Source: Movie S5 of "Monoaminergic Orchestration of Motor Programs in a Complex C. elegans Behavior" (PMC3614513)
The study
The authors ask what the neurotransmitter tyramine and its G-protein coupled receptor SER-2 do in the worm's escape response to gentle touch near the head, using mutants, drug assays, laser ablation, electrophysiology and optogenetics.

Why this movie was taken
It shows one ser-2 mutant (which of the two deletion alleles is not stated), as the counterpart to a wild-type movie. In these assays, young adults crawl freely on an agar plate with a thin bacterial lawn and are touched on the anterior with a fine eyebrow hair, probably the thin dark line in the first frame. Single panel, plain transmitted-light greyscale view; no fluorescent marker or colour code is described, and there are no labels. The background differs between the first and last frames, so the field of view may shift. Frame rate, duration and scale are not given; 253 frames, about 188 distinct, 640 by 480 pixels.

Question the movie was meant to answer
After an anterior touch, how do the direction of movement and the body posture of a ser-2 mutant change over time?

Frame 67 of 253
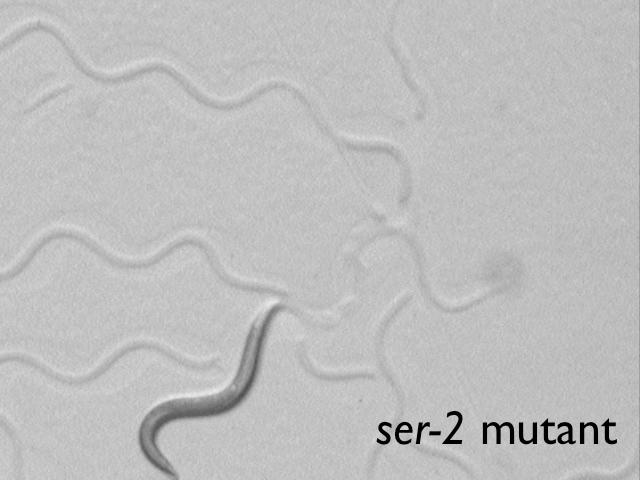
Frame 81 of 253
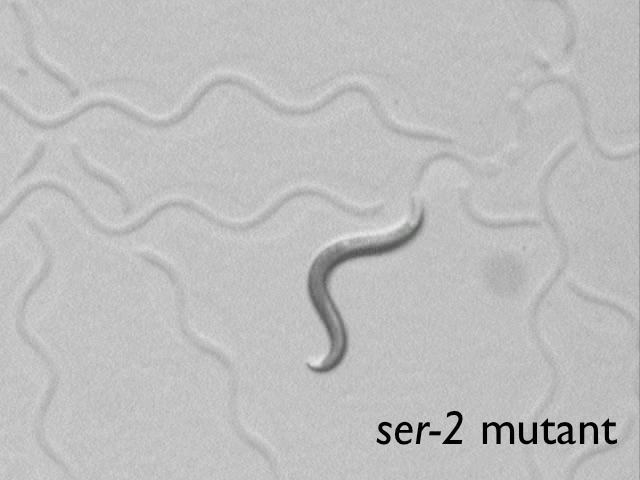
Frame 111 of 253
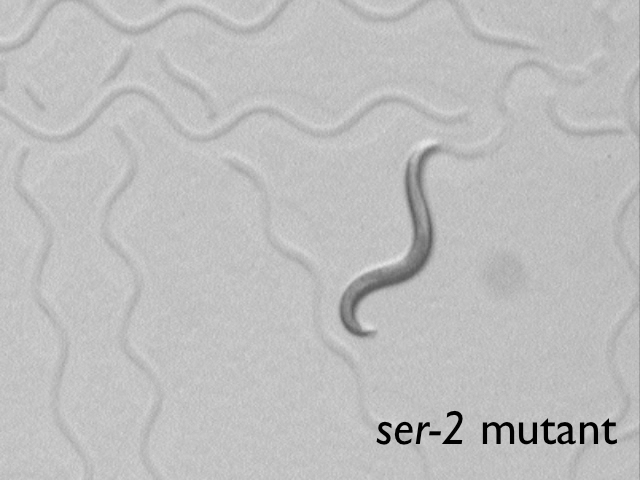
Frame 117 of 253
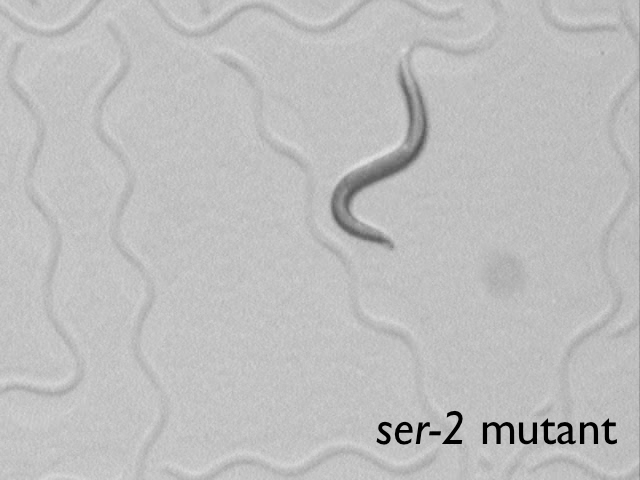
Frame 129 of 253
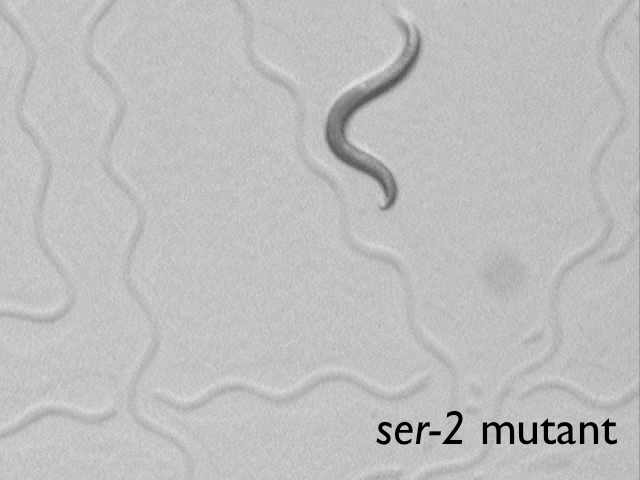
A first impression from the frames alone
Late backward bends are deeper on the side opposite the turn, so backing and turning add up like a three-point turn. Seen: the tail curls around frames 67-73, 109-117 and 161-181 shorten one side of the worm. The intervening bends around 81-94 and 129-145 shorten the other side. By eye, the first set becomes deeper over the reversal, and the last bend on the other side (about 137-145) is one of the shallowest. The reversal path curves accordingly. The later turn uses that shallower side. Backing along a curve to one side and then advancing along a curve to the other rotates the heading in the same sense, so the worm leaves nearly opposite to its first heading without a closed omega. Known: escape omega turns are usually ventral. Inference: if this turn is ventral, the reversal was dorsally biased. That is what unrelieved VD GABA release onto ventral muscle could produce, so a SER-2-dependent bias might appear before the turn. The ventral side is not identified and this is one animal, so ordinary path variation could also explain it.

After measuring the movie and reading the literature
Mutant worm's backing path curves before its turn
In the one ser-2 mutant escape shown, bends during backing deepened on the side opposite the coming turn, so backing rotated the worm by about 40 degrees in the same sense as the turn; the one wild-type escape rotated the same way by about 6 to 16 degrees.

What cannot be tested comes first. There is one ser-2 escape and one wild-type escape, and the vulva could not be resolved in either. No movie therefore tests whether the mutation, or dorsal muscle, causes what follows.

A touched worm backs away, then swings its head round and leaves in a new direction. The first reader thought this mutant began turning while still backing, because its bends were deeper on one side. I traced the midline in each distinct image and measured both sides.

The main observation holds in this worm. Successive bends opposite the later turn measured 83, 108 and 121 degrees; turn-side bends 73, 88 and 84. The order survives changes in smoothing and threshold, and synthetic worms show no orientation bias. Backing followed a curve, rotating the body 41 degrees in two cycles. The turn continued in the same sense, for at least 147 degrees in all. Two details fail. The last turn-side bend is the deepest of its side near the tail, not shallow, and the imbalance is present from early backing.

The wild-type escape weakens any link to the mutation. It has the same sign, rotating 6 degrees in one cycle or, at another wave phase, 16 in two. Its first gap between sides is even larger than the mutant's first, though from a weak trace; later gaps are only 1 to 7 degrees and do not grow. The other three movies show no touch escape in the frames sampled.

The source paper scores reversal length, turn closure, omega angle and total escape angle; I found nothing on rotation during backing. The nearest known result is PMC5030097. In 91 wild-type escapes, body curvature in the reversal predicted its rotation, which averaged 23 degrees against the turn with a spread of about 49 degrees by my conversion; tyramine was the suggested cause. Typical backing thus subtracts from the turn. Our mutant, 41 to 78 degrees the other way, lies about 1.3 to 2.1 spreads from that mean, with a different stimulus.

The best reading is ordinary variation: one more example of a known contribution of the reversal to reorientation. Its sign is also what loss of a tyramine-driven ventral bias through SER-2 would give, and I found no published test of that in ser-2 or tyramine-deficient worms. I put it at 17 percent. Signed reversal curvature in about 50 vulva-marked worms per genotype would settle it.

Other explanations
(1) SER-2-dependent dorsal bias in backing, about 20%. For: SER-2 inhibits release from GABA neurons onto ventral muscle; PMC5030097 proposes that tyramine sets up body asymmetry in the reversal, normally rotating the worm the other way. Against: one animal, ventral side unseen, allele unstated, wild type shares the sign. Absence of turning bias in ordinary ser-2 movement (Fig 4B) neither supports nor excludes it, as basal tyramine may be low.
(2) An early turn command bending the whole body, about 5-10%. Could explain rotation after frame 160, not the 41 deg gained by frame 132.
(3) Measurement artefact, under 3%. Thresholds, smoothing and synthetic worms hold; bend angles do not depend on stage motion.
(4) Steering by old tracks or uneven lawn, a few percent. The worm passes old tracks; not tested.

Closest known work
PMC5030097 (opened): nearest. Same: reversal, turn and post-turn each contribute to escape reorientation; mean curvature in the reversal predicts its rotation; tyramine is proposed as cause, citing the source paper. Differs: heat stimulus; mean reversal rotation OPPOSES the turn, here it adds; a search for ser-2 and tdc-1 found no such mutant data. Left as new: only one ser-2 example, with adding sign and a bend-by-bend build-up.
PMC13246447 (passages): head curvature and SAAV activity in reversals decode the coming turn. Differs: head and neural activity, not posterior bends or ser-2.
PMC6062986 (passages): SER-2 lowers RME calcium during backing and omega turns. Differs: head neurons; no reversal path curvature found.
PMC8932558 (passages): flp-18 and tyramine in the escape; no reversal asymmetry found.
PMC7338056 (passages): escape sequence; no such asymmetry found.

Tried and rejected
Vulva location by straightening and averaging and enlarged views: no convincing landmark, so ventral was not assigned. Wild type after frame 171 discarded (self-contact). Frames before about 20 (S5) and 31 (S4) discarded because the hair merges with the worm. Cycle-average facing near the end of backing mixes in the turn, so phase-matched frames were used. Rejected: that the last turn-side bend is shallow; that only late bends are unequal; that wild type lacks the sign. My first draft gave wild-type rotation as 6 to 8 deg; the other wave phase gives 16 over two cycles, with a weak starting frame that breaks at threshold 12, so the range is now 6 to 16.

